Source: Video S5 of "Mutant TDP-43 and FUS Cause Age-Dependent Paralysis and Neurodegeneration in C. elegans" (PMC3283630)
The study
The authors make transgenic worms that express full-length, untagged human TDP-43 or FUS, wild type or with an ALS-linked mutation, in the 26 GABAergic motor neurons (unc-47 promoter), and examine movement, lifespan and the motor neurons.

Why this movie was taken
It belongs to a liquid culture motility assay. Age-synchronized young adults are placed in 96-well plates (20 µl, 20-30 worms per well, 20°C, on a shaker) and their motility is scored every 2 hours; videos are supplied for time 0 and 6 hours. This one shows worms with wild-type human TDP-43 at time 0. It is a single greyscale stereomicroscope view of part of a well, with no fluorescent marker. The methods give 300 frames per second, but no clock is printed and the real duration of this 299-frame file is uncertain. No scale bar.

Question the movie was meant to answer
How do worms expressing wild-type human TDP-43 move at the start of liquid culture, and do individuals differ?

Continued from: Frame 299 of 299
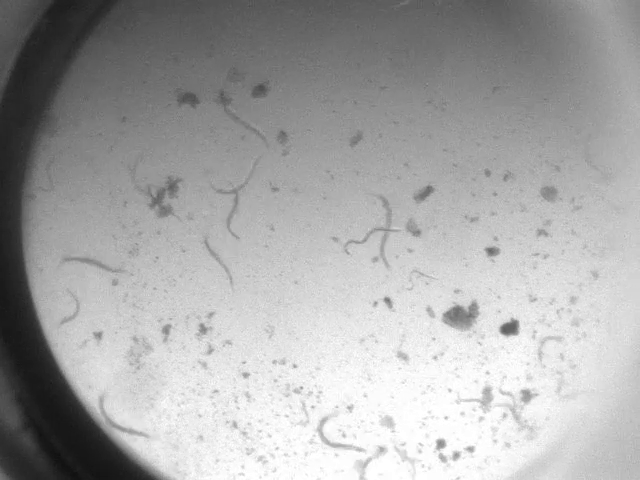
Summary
Young adults express human TDP-43 in 26 GABAergic neurons. In normal worms, cholinergic neurons contract one side while DD/VD neurons relax the other, and alternating this makes the worm thrash. Most animals here reversed C-bends throughout frames 1-299, with full cycles of roughly 11-16 frames. If playback is near 30 frames per second, that is about 2-3 cycles per second over 10 s. Bends repeatedly began at one end and spread along the body (51-117). One adult turned its strokes into travel, from below the small slow worm at 172 across the central adult by 299. Others stayed anchored to debris.

The central adult and the small worm beneath it never thrashed, but they were not still. The central adult passed a bend along its body: the bend at its free end unrolled by about 60, the opposite bend formed there and reached about 0.3 of the body length by 180, then stalled. That half cycle took about 170 frames, against 6-8 in swimmers. The small worm curled one end into a loop by about 135 and reopened it by 175. Both moved before the passing adult arrived (about 200) and while debris hardly moved, so both were probably alive.

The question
The movie answers partly. At time 0, most wild-type TDP-43 worms swim vigorously, alternating deep bends without visible fading (frames 51, 58, 84, 138 and 283-299). Because worms without GABA still alternate but swim slowly (PMC7986531), it is the speed, not the alternation itself, that suggests inhibition still works. In file frames, their cycles (typically 13-16) are no longer than those in the N2 and unc-47p::GFP time-0 movies (about 18), but capture rates may differ, so subtle differences cannot be judged. Individuals clearly differ: two bend more than twenty times more slowly, some hold coils, and cycle lengths vary. Non-thrashing worms also appear in the N2 and GFP time-0 movies, so these exceptions cannot be assigned to TDP-43. The clip does not show decline by 6 hours. The small worm is only about 0.7 of the central adult's length and may be a larva.

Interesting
1. The central adult carries a full-bodied but extremely slow wave that stalls near frame 180. I am confident of the movement, unsure of the cause. Wild-type worms in liquid alternate swimming with quiescence, and GABA-deficient worms have long quiescent bouts (PMC2834598), so it may be entering rest; TDP-43 toxicity, injury or adhesion to the floor are alternatives. Longer filming, harsh touch, and a GABA-neuron reporter with anti-TDP-43 staining, beside controls, would separate these.

2. Some worms hold deep coils, then release them (small worm, 80-89; upper-group adult, about 246-271). Weak inhibition could prolong a bend, but crowding could too. One small worm looped about once per stroke (97, 112), so some loops are probably just exaggerated strokes. I am sure of the release, unsure of the cause. Isolated animals, controls and muscle calcium imaging would test it.

3. The lower-middle pair kept different rates, about 12 and 14 frames per cycle (93-172), converging to 12-13 by 283. Each circuit probably sets its own pace, which sensory feedback or state can shift. My confidence is moderate, since the clock is unverified and one frame in every 45 is repeated. Tracking isolated worms with a verified clock would test it.

